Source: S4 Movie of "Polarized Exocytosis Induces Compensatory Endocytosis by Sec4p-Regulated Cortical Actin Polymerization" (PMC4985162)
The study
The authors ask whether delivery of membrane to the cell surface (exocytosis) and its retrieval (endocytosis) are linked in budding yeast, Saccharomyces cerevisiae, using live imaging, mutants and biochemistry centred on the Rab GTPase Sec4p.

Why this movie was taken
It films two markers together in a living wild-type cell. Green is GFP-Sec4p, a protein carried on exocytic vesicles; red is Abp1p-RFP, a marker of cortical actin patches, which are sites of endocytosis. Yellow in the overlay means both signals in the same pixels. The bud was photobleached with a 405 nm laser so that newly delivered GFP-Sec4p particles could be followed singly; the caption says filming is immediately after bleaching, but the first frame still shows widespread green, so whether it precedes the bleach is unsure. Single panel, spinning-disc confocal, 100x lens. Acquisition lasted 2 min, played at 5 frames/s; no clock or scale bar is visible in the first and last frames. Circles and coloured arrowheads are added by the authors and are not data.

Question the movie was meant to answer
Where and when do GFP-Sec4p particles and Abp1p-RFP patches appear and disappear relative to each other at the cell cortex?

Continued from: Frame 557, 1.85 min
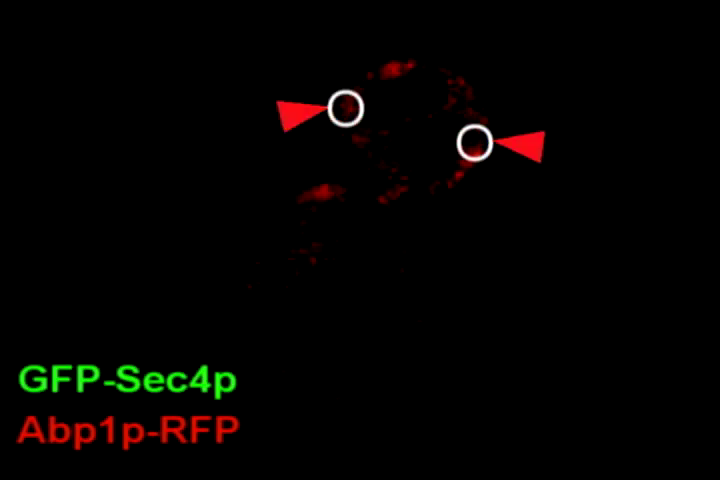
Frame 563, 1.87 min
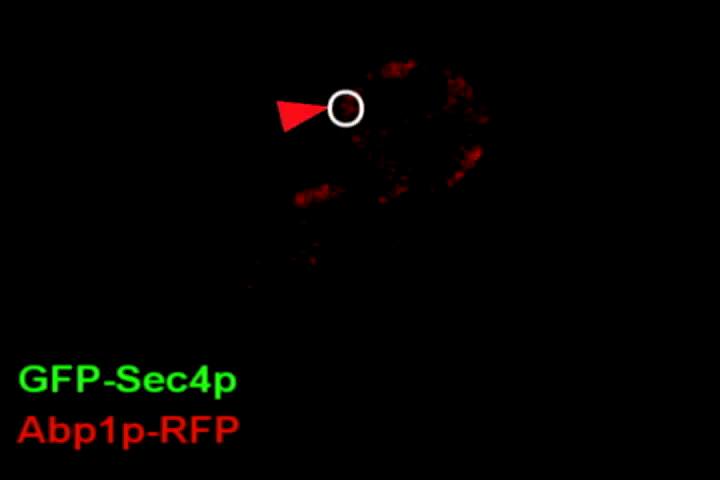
Endocytic actin persists at the flank site where Sec4p was lost earlier. With the authors' circle gone, Abp1p there is a bright patch running into the row of spots toward the neck. Patch and row keep the positions they held a second ago, so most of the apparent gain is actin the circle's rim had covered, and no fresh burst of assembly needs to be inferred. I was therefore too quick to read the row as separate new patches, since it may be partly a spread of this patch or a cluster with it. Its persistence does make a momentary focus flicker less likely.

At the shoulder, Abp1p dims at the core and strengthens at the outer end, hinting at a shift between neighbouring patches, though one step cannot separate turnover from movement. The opposite flank keeps weak Abp1p without Sec4p, so actin there still outlasts detectable Sec4p.

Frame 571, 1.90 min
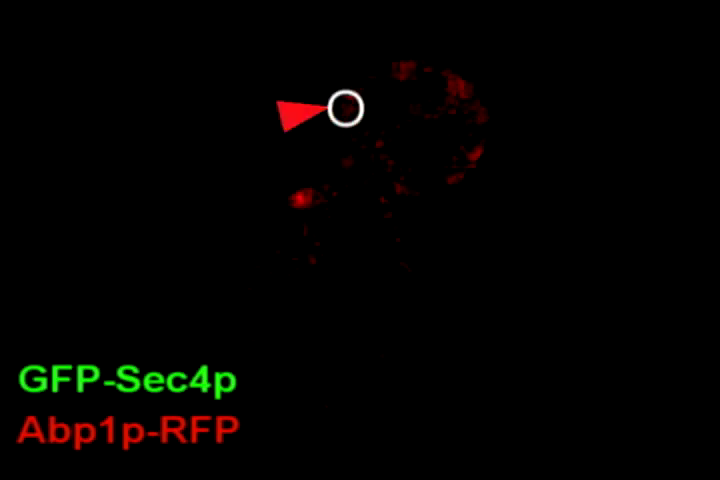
Endocytic actin along the junction shoulder gathers at its outer end. In one step of about a second, an elongated pair of Abp1p patches becomes a single, brighter outer focus as the inner one fades to specks. This supports the shift between neighbouring patches suggested in my last note. The inner patch has probably disassembled while the outer one assembled, though movement or merging could look the same. Loss at one end with gain at the other argues against simple bleaching.

On the flank freed from its circle, the continuous Abp1p band breaks into two dimmer foci. Separate patches, my earlier reading, therefore now looks likelier than one spreading patch. At the still-circled opposite flank, Abp1p weakens but remains about nine seconds after Sec4p was lost, consistent with actin disassembly ending that sequence. Scattered spots near the upper body's base also rearrange. Because all this happens in one step, a slight focus shift may contribute.

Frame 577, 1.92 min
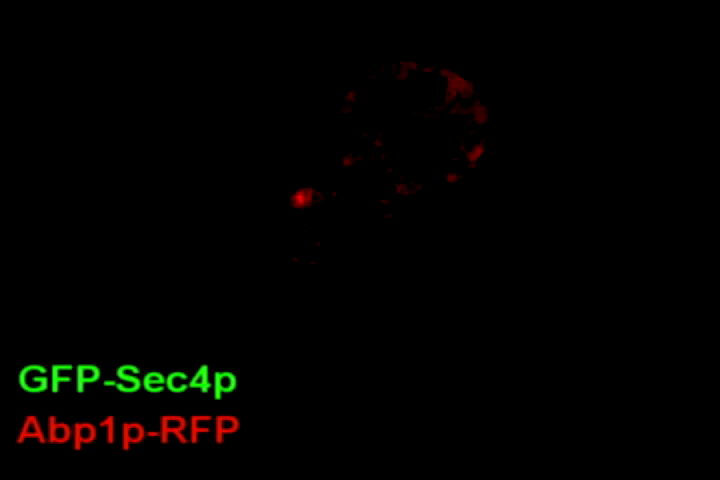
Endocytic actin at the opposite flank nears the end of its cycle. In this one-second step Abp1p almost disappears from the middle of the site where Sec4p was lost about ten seconds earlier. With the circle gone, a small Abp1p focus is visible toward the cap, where the rim had partly covered it, so it need not be newly assembled. Actin is probably being disassembled after scission at the original spot, while a neighbouring patch or remnant persists.

On the other flank, the two Abp1p foci stay separate and the one nearer the neck becomes more compact, which supports distinct patches. The shoulder's outer focus holds its place and brightness, making a momentary focus flicker a poorer explanation for last step's shift. Between the shoulder and the formerly circled site, a faint Abp1p spot sharpens, perhaps as a patch assembles. Sec4p remains undetectable, so these changes show actin turnover but cannot test whether delivery came first.

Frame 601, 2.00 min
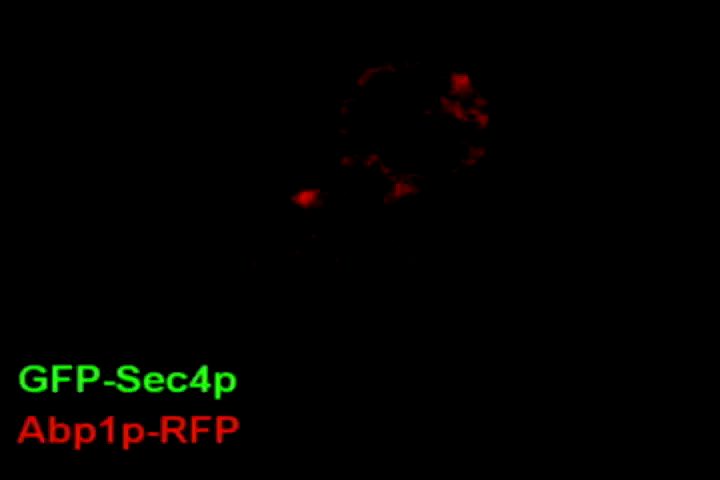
Endocytic actin is now being redistributed around the upper body. On the flank with two Abp1p foci, the one nearer the neck shrinks over about three seconds and is gone by the end, while its neighbour dims. Meanwhile, Abp1p builds up at the upper body's base. Scattered spots there gather into a short row, and the patch beside the neck becomes larger and brighter. At the cap, an Abp1p patch brightens and condenses. Actin is probably being disassembled at older patches after scission while Arp2/3 builds new networks elsewhere. Simultaneous loss and gain argues against bleaching alone, but much of the change falls in the last step, so a focus shift may contribute.

On the opposite flank, the small Abp1p focus left toward the cap also fades, consistent with actin clearing there. The shoulder patch persists, spreading slightly toward the neck, so retrieval there probably continues through overlapping patches. Sec4p remains undetectable, so these last seconds cannot show whether delivery preceded the new patches.

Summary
Budding yeast add membrane where they grow and retrieve it nearby. From other work, Sec4p-bearing vesicles travel along actin cables, tether through the exocyst for about five seconds and fuse, and sudden loss of Sec4p from a stationary focus marks fusion (PMC9671497). Abp1p marks the branched actin that drives late endocytosis. At 0.00 min Sec4p capped the upper body, filled the larger body's cytoplasm, and overlapped Abp1p on the shoulder beside the neck. Until about 1.1 min the shoulder alternated between Sec4p-rich and actin-rich states over seconds. Its Sec4p core was lost by about 1.2 min, but actin patches persisted to the end. The longest sequence was unmarked: at the cap edge, Sec4p appeared at 0.12 min, overlapped Abp1p strongly from 0.50 min, and left an actin patch that dispersed by about 1.0 min. Sites were reused: one flank spot was circled at 0.09–0.57 and again from 1.37 min, and Sec4p returned to the spot near the neck at about 1.1 min. Other actin patches turned over without visible Sec4p. Sec4p faded gradually in both bodies with no bud-specific bleach, and outside the circles was nearly undetectable after about 1.4 min.

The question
The movie answers this partly. The order of loss is more consistent than the order of arrival. Sec4p left before Abp1p at the cap edge (0.62–1.0 min), in part at the circled flank at 0.36, at the upper body's base (1.05–1.2), at the same flank at 1.64, and on the opposite flank at 1.76. At the neck site both vanished together (1.36). On arrival, Sec4p came clearly first at the cap edge (by about 20 seconds) and on the opposite flank (by about 6 seconds). The markers rose together at the circled flank (0.31), the base and the neck site. Abp1p was there first at the flank at 1.37, and actin cleared first at the shoulder near 0.50. In companion movies, Sla1p and Las17p are marked before Sec4p, so vesicles may arrive at endocytic sites already being built. Fusion and scission are not visible and bleaching exaggerates Sec4p loss. The late Sec4p foci are seen only inside the authors' circles, far brighter than unmarked Sec4p, and one reddish spot near the neck is almost certainly annotation. The movie supports association in space and time, not causation.

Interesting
1. The shoulder is a second polarised site, on the larger body beside the neck, while the upper body is still attached. It could be the next bud site, a small bud, or part of the neck region late in division; a mother whose bud is still growing would not normally start another. Confidence in any one is low. Following it for an hour with septin and active-Cdc42 reporters would test this.

2. Patches at the larger body's base assembled and faded between about 0.08 and 0.57 min without a Sec4p focus, one of them lasting about 20 seconds, while Sec4p was still detectable elsewhere. Some retrieval may be independent of local delivery. Confidence is moderate, because dim or out-of-plane vesicles could be missed. Fast volumetric imaging of Sec4p, an exocyst subunit and Sla1p, with and without a secretion block, would test it.

3. The cap-edge Sec4p focus lasted about 20 seconds before strong overlap with Abp1p near 0.50 min, and kept brightening until 0.62 min despite bleaching. That fits a tethering hot-spot where vesicles arrive in succession (PMC9671497), followed by prolonged retrieval at the same place. Confidence is moderate. Faster single-vesicle tracking with exocyst markers and a pH-sensitive cargo reporting fusion would separate this from one slow vesicle.

